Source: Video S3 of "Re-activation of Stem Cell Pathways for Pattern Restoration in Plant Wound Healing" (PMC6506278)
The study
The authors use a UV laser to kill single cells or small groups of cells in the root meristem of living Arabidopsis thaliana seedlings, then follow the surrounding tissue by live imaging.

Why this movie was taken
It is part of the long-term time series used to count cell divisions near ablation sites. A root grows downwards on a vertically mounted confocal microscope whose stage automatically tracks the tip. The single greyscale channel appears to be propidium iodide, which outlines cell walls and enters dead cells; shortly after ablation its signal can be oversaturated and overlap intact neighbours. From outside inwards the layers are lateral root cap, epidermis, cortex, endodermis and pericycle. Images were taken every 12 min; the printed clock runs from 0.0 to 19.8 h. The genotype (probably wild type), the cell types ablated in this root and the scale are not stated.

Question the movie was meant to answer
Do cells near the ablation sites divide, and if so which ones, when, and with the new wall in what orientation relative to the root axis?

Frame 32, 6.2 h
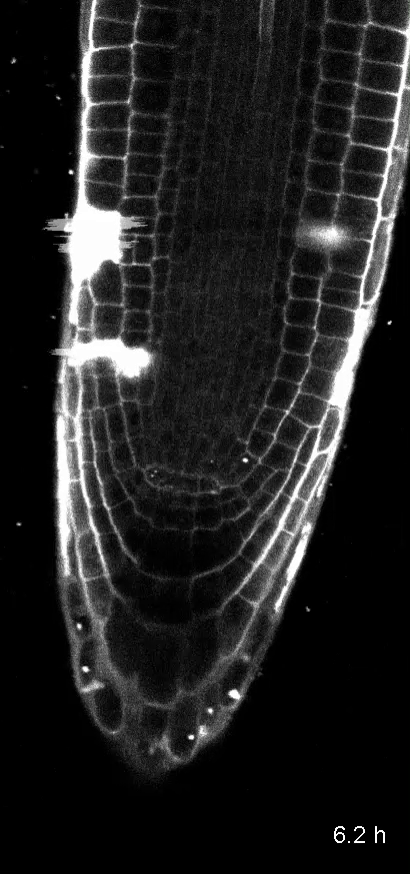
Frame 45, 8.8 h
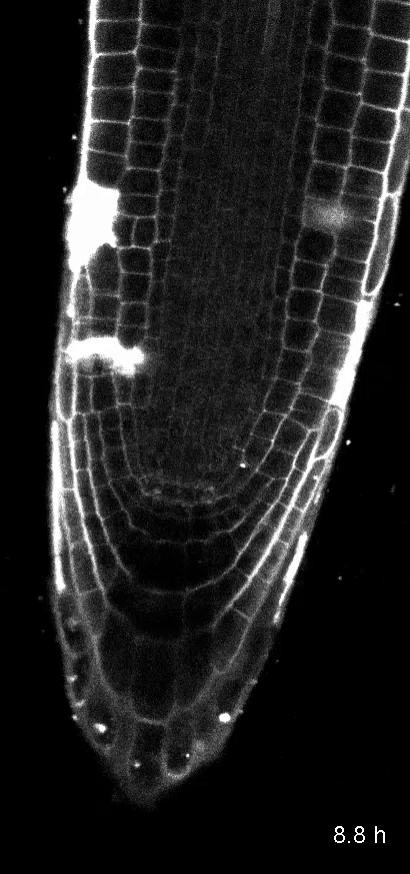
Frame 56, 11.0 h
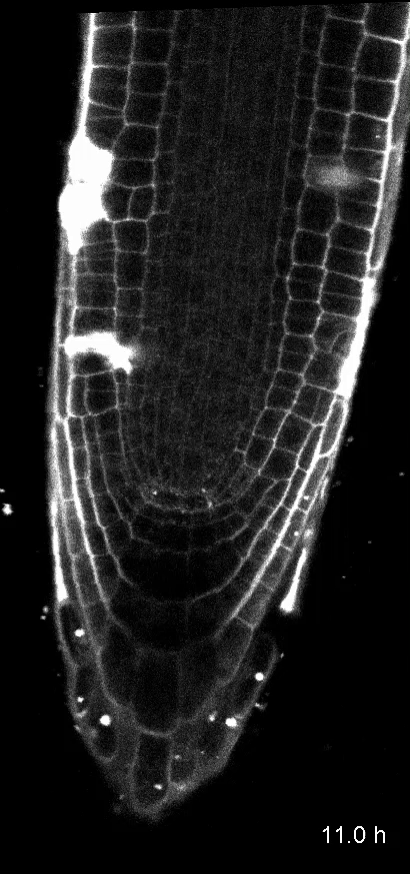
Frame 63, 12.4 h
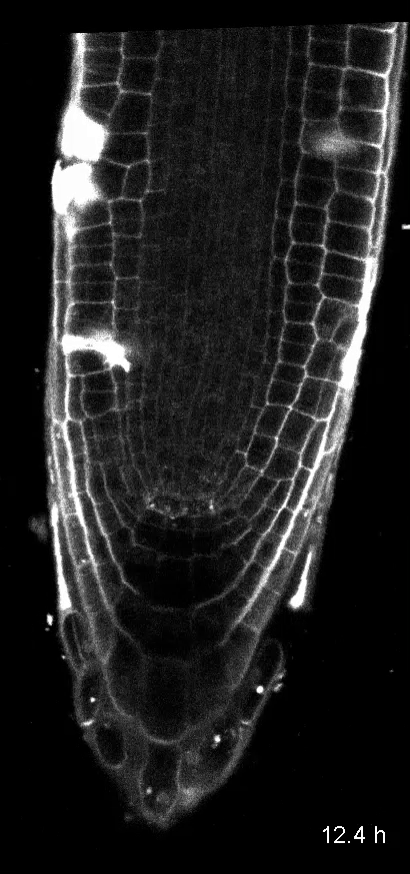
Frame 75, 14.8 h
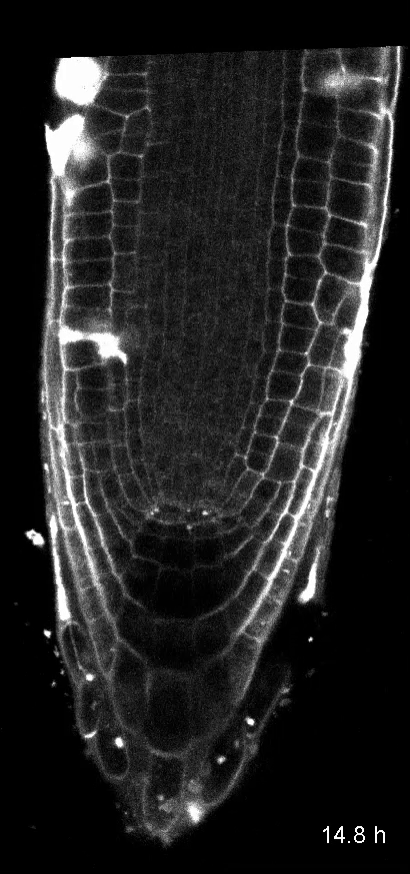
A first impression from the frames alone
Three neighbouring epidermal cells divide lengthwise or obliquely in a non-sequential order (shootward end, two places rootward, then the middle). Seen: the new walls appear at about 7.4-7.8 h in the most shootward cell, 9.8-10.2 h two places rootward, and 11.4-12.0 h in the cell between them. The outer daughters lie where cap cells were lost, and the most shootward one enlarges. Known: in the undamaged root, periclinal epidermal divisions that supply lateral root cap are a property of the initials near the tip, so files this far shootward would not be expected to make them. Inference: epidermal cells may resume an initial-like cap-forming division. The order, with the middle cell last, argues against one signal travelling along the file. It fits each cell meeting a local contact cue and acting on it when its own cell cycle allows.

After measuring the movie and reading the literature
Staggered lengthwise skin-cell divisions beneath killed root cap
In one root, three of four skin cells lying against killed root-cap cells divided lengthwise or obliquely, at about 7.5, 10 and 11 hours with the middle cell last; this is the repair division the source paper already describes, and an order seen in three cells cannot show what triggered it.

What triggers these divisions cannot be tested here: the movie is one root in one plane, without a cell-cycle, identity or force marker, and no other movie repeats the ablation.

The root's skin (epidermis) is normally covered by root cap, and only initials near the tip divide lengthwise to make new cap. Here cap cells on the right flank had been killed. Three neighbouring epidermal cells beneath gained new walls. The most shootward (A) gained an oblique wall that rises above a mirrored-line control from 7.2 h and is clear by 7.8 h. The cell two places tipward (C) gained a lengthwise wall at about 10.0 h and the middle cell (B) at about 10.8-11.4 h. Neighbouring tissue stays in plane and the walls strengthen gradually, so drift is an unlikely source until about 16.4 h. The observation is confirmed, in 3 of 3 cells.

The wider count is less tidy. A fourth cell, D, also lies against the dead strip but divided crosswise from about 9.0 h, so 3 of 4 contact cells divided lengthwise or obliquely. Beside living cap, 0 of about 8 cells followed by eye did so. C touches dead cap only partly. The strip began as two bright peaks, probably two laser hits, a layout the authors also mark in S2G and S3D.

That such cells resume a cap-forming division is the paper's own result: cap ablation causes lengthwise epidermal divisions (Fig 1D), and FEZ and SMB switch on beforehand, with SMB kept in the outer daughter (Figs 4B, 6B-C). Staggered timing is plotted too. Our times fit Figs 6E and S6C, but B and C are later than the nearly uniform epidermal response of Fig 3B, and late for S3A-B. Fig S6A shows several FEZ-positive neighbours with one division arrowed by 10 h.

That a middle-last order argues against a travelling signal is weak: four of six orders of three independent cells are non-sequential, and a wave with variable lag could give it. Cell-cycle gating is plausible, but size does not support it reliably: B was smallest at 5.8-7.0 h yet largest of the three at 3.4 h in rough outlines.

No paper I found, including the group's review PMC6900583, reports the order among neighbours. It is a small unreported detail of a published phenomenon. Verdict: ordinary restorative division with timing scatter (about 85%). D's crosswise division is mildly unexpected, but published epidermal response rates of about 80-93% (Figs 6D, S3C) allow for it.

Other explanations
1. Older walls brought in by drift or rotation: about 4%. For: single plane; clear drift after f83-90. Against: gradual build-up inside stable outlines.
2. A signal spreading from one or two hits sets the order (contributor to timing): about 15%. For: two early peaks; variable lag could hide a wave. Against: B lies near the second hit and is last, C is furthest and second.
3. Mechanical release triggers or orients division (compatible with the leading explanation): about 35%, untested. For: A's outer daughter bulges and its wall tilts; the paper proposes mechanics and geometry. Against: no force or microtubule readout.
4. Ordinary cap-layer division for C only: about 12%. For: C sits just above the upper end of an existing young cap layer. Against: C is several cells above the initials; 0 of 2 cells tipward of it made a lengthwise wall, though these already have a cap layer, so this is weak.

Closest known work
PMC6506278 (opened; source): same cells, division plane, broad time window and proposed stem-cell programme. PMC6900583 (opened in passages; same group's review): division time shortened from 18 h to 5-12 h, limited to cells directly adjacent to the wound, outer daughter takes the lost cell's fate, trigger unknown. What is left as new: only the order among three neighbours, plus one crosswise-dividing neighbour, in one root. Eight searches returned no paper on that order; openly licensed papers only.

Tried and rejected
Plane change as source of the walls: rejected for 7-12 h, not after f83. Fixed-shear kymograph of A: too noisy, replaced by the oriented-line search, which itself fails after 9.2 h. Crosswise walls in B and C daughters at 15-16 h: not used, close to the start of drift. Cell size as predictor of order: fails at 3.4 h. Single-origin wave test: ill posed, because there were probably two hits.

